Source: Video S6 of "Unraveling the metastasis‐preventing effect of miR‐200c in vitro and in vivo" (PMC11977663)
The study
The authors ask how the microRNA miR-200c affects metastasis in mice and migration of human breast cancer cells in culture, comparing cells with and without miR-200c in collective and single-cell migration assays.

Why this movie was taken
It belongs to the single-cell assay, in which one cell sits on an adhesive pattern of two square islands joined by a thin bridge. The cell is a wild-type MCF7 cell (epithelial human breast cancer line that expresses miR-200c). One panel: brightfield in grey; nucleus in blue (Hoechst 33342), although no blue is visible in the first frame; the red dumbbell appears to be the pattern coated with Alexa647-labelled fibronectin (the caption does not explain the red). The MCF7 pattern was made 1.3 times larger than that for the other cell line. 10× objective, 37 °C, one image every 10 min according to the methods; no clock is printed. Scale bar 35 µm. The file's caption says wild type; the frames alone cannot distinguish this from the matching miR-200c knockout movie.

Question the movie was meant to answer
How does a single wild-type MCF7 cell behave and move on the two-island pattern over time?

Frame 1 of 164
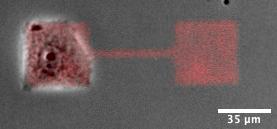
A single MCF7 breast cancer cell sits on one fibronectin island and has a choice: stay, or cross a bridge roughly 5 µm wide and 55 µm long to an identical empty island. Integrins grip the fibronectin, actin polymerisation pushes out protrusions, and myosin-driven contraction pulls the cell body and nucleus along. Because the surroundings presumably resist adhesion, the bridge is the only route, so crossing requires a protrusion to enter it, reach the far side and win the tug-of-war against adhesions behind. In other epithelial cells, miR-200c represses ZEB1 and ZEB2, sustaining E-cadherin and an epithelial state. With no neighbours to hold, this assay asks how such a cell moves on its own.

The cell is now well spread and confined, its margins straightened along the sides of an island about 42 µm wide, as expected when adhesions anchor at the pattern edge and cortical tension spans between them. An oblique ridge cuts across the corner beside the bridge, probably the border between a thicker cell body and a thin lamella, or a tense edge short of that corner. The bridge and far island show no clear protrusion. Dark round bodies near the cell centre could be vacuoles, droplets or nucleoli; without visible Hoechst signal, the nucleus cannot be placed securely.

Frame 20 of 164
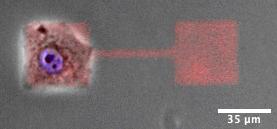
Over about three hours, the cell spreads its edge up to the bridge mouth but does not enter the bridge. For the first hour and a half the oblique ridge holds the margin short of the mouth. It then gives way beside the mouth, and by about 2.5 hours the margin has advanced roughly 5 µm to the island's edge, ending in a small dark tip that stays until the end. A darker speck sits just past the mouth in a single frame; it could be a ruffle or drifting debris. The edge has probably spread by local actin-driven extension, yet nothing extends along the bridge.

Hoechst signal climbs steadily, most likely as the dye enters the living cell and binds DNA. The dark round bodies lie inside the nucleus and exclude dye, so they are most likely nucleoli, and they act as landmarks. The smaller one swings roughly 60 degrees toward the bridge side beneath the larger one, mostly between about 40 and 90 minutes, then wavers. This suggests nuclear rotation, probably from actin flow or microtubule motors pulling on the envelope, although tilting could contribute. The nucleus stays on the half of the island away from the bridge.

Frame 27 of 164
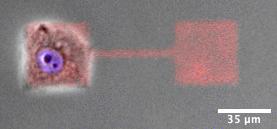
The cell relaxes the small point it had made at the bridge mouth and rounds out into the neighbouring corner, so its first contact with the bridge does not become a crossing. Over about 70 minutes, the margin beside the bridge straightens, while the oblique ridge shifts outward and bows toward the corner. Granular cytoplasm fills more of the space behind it. The bowing fits cell body spreading into that corner better than a taut edge cutting across it, probably through local actin-driven extension, weaker edge contraction, or both.

At the bridge mouth, any protrusion may have been too weakly anchored to resist cortical tension. The point could equally have been where tense margins met, never a true exploratory protrusion.

The nucleus remains on the half away from the bridge, and its nucleoli only waver in orientation, so the earlier rotation has not continued. The cell is reshaping its periphery without net movement.

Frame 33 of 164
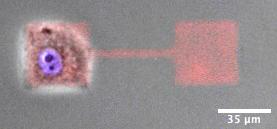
The cell stays on its island, and its nucleus now turns back in the opposite direction. Over this hour the smaller nucleolus swings from the bridge side of the larger one to nearly beneath it, a change of roughly 25 to 30 degrees. Most of it comes in the second half hour, after some wavering. This undoes much of the earlier turn, which argues against steady one-way rotation. Probably the pulls of actin flow and microtubule motors on the envelope shift in balance as the cytoplasm rearranges. The nucleus also looks narrower in the last frame, so a change in tilt or squeezing could contribute.

Granular cytoplasm gathers in a darker arc behind the rounded bridge-side margin, suggesting that organelles are redistributing there. The cell has not turned this into directed movement: the bowed ridge holds its place, the nucleus stays on the far half, and no protrusion enters the bridge.

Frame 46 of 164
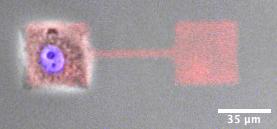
The cell draws its thick body back from the bridge and stretches it across the island's diagonal, then begins to spread again. From about 6 to 7 hours the bowed ridge moves inward and the body edge facing the bridge retreats roughly 4 µm from the mouth. The granular body then also leaves the opposite outer corner. It becomes a lozenge running from the corner holding the dark body to the bridge-side corner diagonally across. Probably cortical contraction pulls in the two free corners while adhesions hold the other two, although thin lamella may remain behind.

The nucleus follows this shape. The smaller nucleolus swings about 30 degrees toward the bridge side in under an hour as the nucleus's long axis lines up with the stretched body, then returns by a similar amount by the end. Cell shape may therefore help set nuclear orientation, alongside direct actin or motor pulls. The nucleus drifts only about 2 µm toward the island's centre, and the dark body shifts about 3 µm toward the bridge side.

Small points appear briefly at the outer corners and, late on, at the corner cut off by the ridge, which then begins to fill. These are probably failed protrusions or strands left by retraction. The bridge stays empty.

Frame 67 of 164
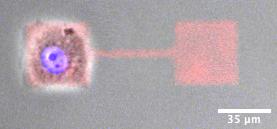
The cell spreads back over its island and turns its nucleus further than before, without entering the bridge. In the first hour the thick body refills the cut-off corner and its edge returns roughly 4 µm to the bridge mouth, so the earlier withdrawal was reversible. A small dark spot sits beside the mouth for one frame and is gone; it is too brief to separate a ruffle from debris.

During this respreading the smaller nucleolus swings about 60 degrees toward the bridge side, until it lies almost level with the larger one. It holds there for about 40 minutes, eases back by about 20 degrees, then by a further 30 degrees in the last half hour or so. The nucleus's long axis turns with the nucleoli, favouring in-plane rotation over tilt. The nucleus shows no single resting orientation.

Meanwhile the dark body travels about 11 µm along the margin toward the bridge side, circling the opposite way from the nucleus at first. The cytoplasm is therefore not swirling as one unit; separate motor or actin-driven pulls probably act on each.

Granular cytoplasm draws into a rounder mass by the end, leaving a clearer rim, probably thin lamella with few organelles. Nothing extends along the bridge, and the nucleus shifts only 1–2 µm.

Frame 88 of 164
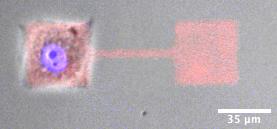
The cell probes outward more often, but mainly from the island's corners and not along the bridge. Over about 3.5 hours, small dark tips appear and vanish at several corners. They are clearest in the last hour, when one extends from the bridge-side corner near the dark body and, for a single frame, another juts from the margin just beside the bridge mouth. By the end the latter is gone, and points stand at that bridge-side corner and at the outer corner of the adjoining side. In fibroblasts on square islands, adhesions form at corners and stimulated cells extend protrusions there (PMC3237434). These tips are probably similar, failing because they meet a surface that integrins cannot grip; some could be debris or strands left by retraction.

Around the first two hours the thick body narrows toward the side holding the dark body, and its bridge-facing edge again draws back about 4 µm behind a sharp ridge. It then returns to the mouth as the ridge fades, so the cell repeatedly gives up and regains the ground beside the bridge.

The nucleus keeps rocking: the smaller nucleolus swings about 45 degrees back, roughly 30 degrees toward the bridge side, then back again. Without an anchored protrusion in the bridge, probing gives no net movement.

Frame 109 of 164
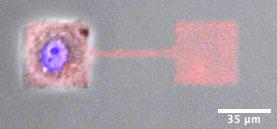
The cell keeps probing from its bridge-side corners while the dark body moves into one of them. The tip at that corner persists for about an hour and a half, then shrinks away. The other bridge-side corner then sends out brief tips, about two and three hours into this interval, each lasting only a frame or two. This fits the idea that corner protrusions find nothing for integrins to grip, so retraction wins. No extension enters the bridge.

The dark body travels about 6 µm into the corner over the first 70 minutes, then stays close to it for about two hours and becomes more compact. Motors or cortical flow probably carry it, and it pauses where the margins meet.

The nucleus only wavers by 10 to 20 degrees for most of the interval, then turns roughly 30 degrees in the last half hour. The smaller nucleolus passes beneath the larger one to the side away from the bridge, and the nucleus's long axis tilts with it, supporting in-plane rotation. The offset timing again suggests that separate forces move the nucleus and the dark body.

Toward the end granular cytoplasm rounds up behind a curved rim on the outer side, probably by contraction or thinning there. The nucleus remains centred a few micrometres to the far side of the island, so the cell makes no net progress.

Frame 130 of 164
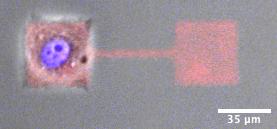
The cell again rearranges its interior without committing to the bridge, and this time the nucleus and dark body circle the same way. The dark body leaves its corner and travels about 17 µm along the bridge-side margin, fastest midway, when it stretches into a thin streak as it passes the bridge mouth, then rounds up again. Such deformation fits a soft vacuole or organelle cluster dragged along the cortex, though ingested or surface-bound debris could look the same. It does not enter the bridge.

The nucleus first turns back by roughly 30 degrees, then swings the smaller nucleolus about 70 degrees to the side away from the bridge, its long axis turning too. Shared cortical actin flow or microtubule transport could now carry both, although the early mismatch shows that any coupling is loose.

Midway, the cell body rounds up behind a curved ridge opposite the vacated corner, probably from a brief rise in contraction or thinning of the rim; the ridge then fades. Small points reappear at the bridge-side corners by the end, so corner probing probably comes and goes. Nothing extends along the bridge, and the nucleus stays centred a few micrometres to the far side of the island's midline.

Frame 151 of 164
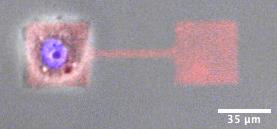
The cell now makes its most sustained internal turn of the movie, but still without travelling. Over 3.5 hours the nucleus rotates about 100 degrees in the direction it had already begun, fastest near midway and pausing once before the last step. The smaller nucleolus ends about 140 degrees from its place two intervals ago, and the nucleus's long axis turns with it, so this is in-plane rotation.

The dark body circles the same way, about 18 µm along a curved path: down the bridge-side margin, round near the corner, then inward beside the nucleus. It covers only about 40 degrees around the nucleus. Two small refractile granules beside the nucleus barely move, so the cytoplasm is not swirling as one; if they lie inside the cell, the nucleus is sliding past them. Local actin flow or microtubule motors probably drive it.

In the last hour the cell body rounds up behind a curved ridge, leaving thin corners, probably through raised cortical contraction. The corner points fade and the bridge stays empty. The nucleus stays centred a few micrometres to the far side: the cell is active, but not polarised toward an exit.

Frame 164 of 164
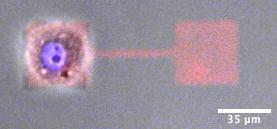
The cell slows its long nuclear turn and, over this last two hours or so, mostly rocks the nucleus. The smaller nucleolus creeps about 10 degrees further round, swings back roughly 30 degrees to the side away from the bridge, then turns forward again by nearly 40 degrees in the last 50 minutes. It ends some 20 degrees beyond where it began, so the earlier turn has weakened without reversing. The opposing actin and microtubule-motor pulls are probably closer to balance.

Near the end the cell withdraws granular cytoplasm from one bridge-side corner into a rounder mass with a clear rim, probably by cortical contraction or thinning of that corner. The nucleus, dark body and refractile granules shift together by about 2 to 5 µm toward the opposite edge, across the bridge axis. This supports the granules lying inside the cell, with the cell body settling as a linked mass.

Across roughly 27 hours, the cell stays mechanically active but never anchors a visible protrusion in the bridge or crosses it. That suggests failure to sustain polarity or win adhesion there; one cell cannot show whether miR-200c is responsible.

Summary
A cell on this pattern can leave only by anchoring a protrusion in the fibronectin bridge, then pulling its body and nucleus through against the adhesions behind. This MCF7 cell never visibly did so in about 27 hours. Between about 1.5 and 2.5 hours its margin advanced roughly 5 µm to the bridge mouth and formed a small tip, which was gone by about 4 hours. The body edge then drew back about 4 µm from the mouth and returned at least twice, at about 6–8 and 11.5–14 hours. Hoechst signal rose over the first 6 hours or so, probably as dye loaded, revealing the nucleus and its nucleoli. Small points appeared at the island's corners from about 6 hours. They were clearest between 13 and 17.5 hours, and came and went again after 20 hours. The nucleus rocked by up to about 60 degrees until about 19 hours, then turned roughly 180 degrees one way by about 25.5 hours, including about 100 degrees between 21.5 and 25 hours, before rocking again. The cell body rounded and flattened intermittently, probably as cortical contraction varied. Its forces produced internal rotation and edge remodelling, not travel.

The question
This wild-type cell remains on its starting island and does not cross. Frames 1, 33, 67, 130 and 164 show the bridge and far island empty and the nucleus centred to the far side of the home island. Frames 20 and 85 show its nearest approaches: a tip at the bridge mouth and a brief one beside it, neither extending along the bridge. Staying in one island with only occasional hops is also the behaviour of non-cancerous MCF10A cells on such patterns (PMC12392504). In the study's knockout movie, the cell holds a tapering protrusion in the bridge from early on, and its tip reaches the far end late, though the nucleus stays home. The control MDA-MB-231 cell crosses repeatedly. The contrast fits a role for miR-200c, but each is one cell, and by its scale bar the knockout's pattern is smaller (islands about 34 against 42 µm, bridge about 41 against 54 µm). The pair cannot give crossing frequencies or show that miR-200c is the cause.

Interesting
First, the nucleus and dark body each end roughly half a turn round in the same direction (frames 1, 130, 164), despite opposite movement early on. A loosely coupled actin flow or microtubule transport could drive both. I am confident of the rotation, less so of shared drive or of what the dark body is. Imaging actin and microtubules while inhibiting myosin II, dynein or microtubules would test it.

Second, the cell's tips favour corners over the bridge (frames 88, 101, 106). Corner tension may concentrate protrusions, while a bridge about 5 µm wide may offer too little adhesion. This is moderately likely; some points could be retraction remnants or debris. Imaging actin and paxillin on wider bridges or rounded islands would separate these.

Third, the cell body repeatedly draws in behind a curved ridge and respreads (around frames 38–50, 71–85, 114–124 and 145–164). In the first episode the nucleus's long axis lined up with the stretched body, then turned away as it respread. This could reflect contractile pulses that also turn the nucleus, though focus or thickness changes could contribute, so I am unsure. Traction force microscopy with a myosin reporter would show whether contraction rises first.

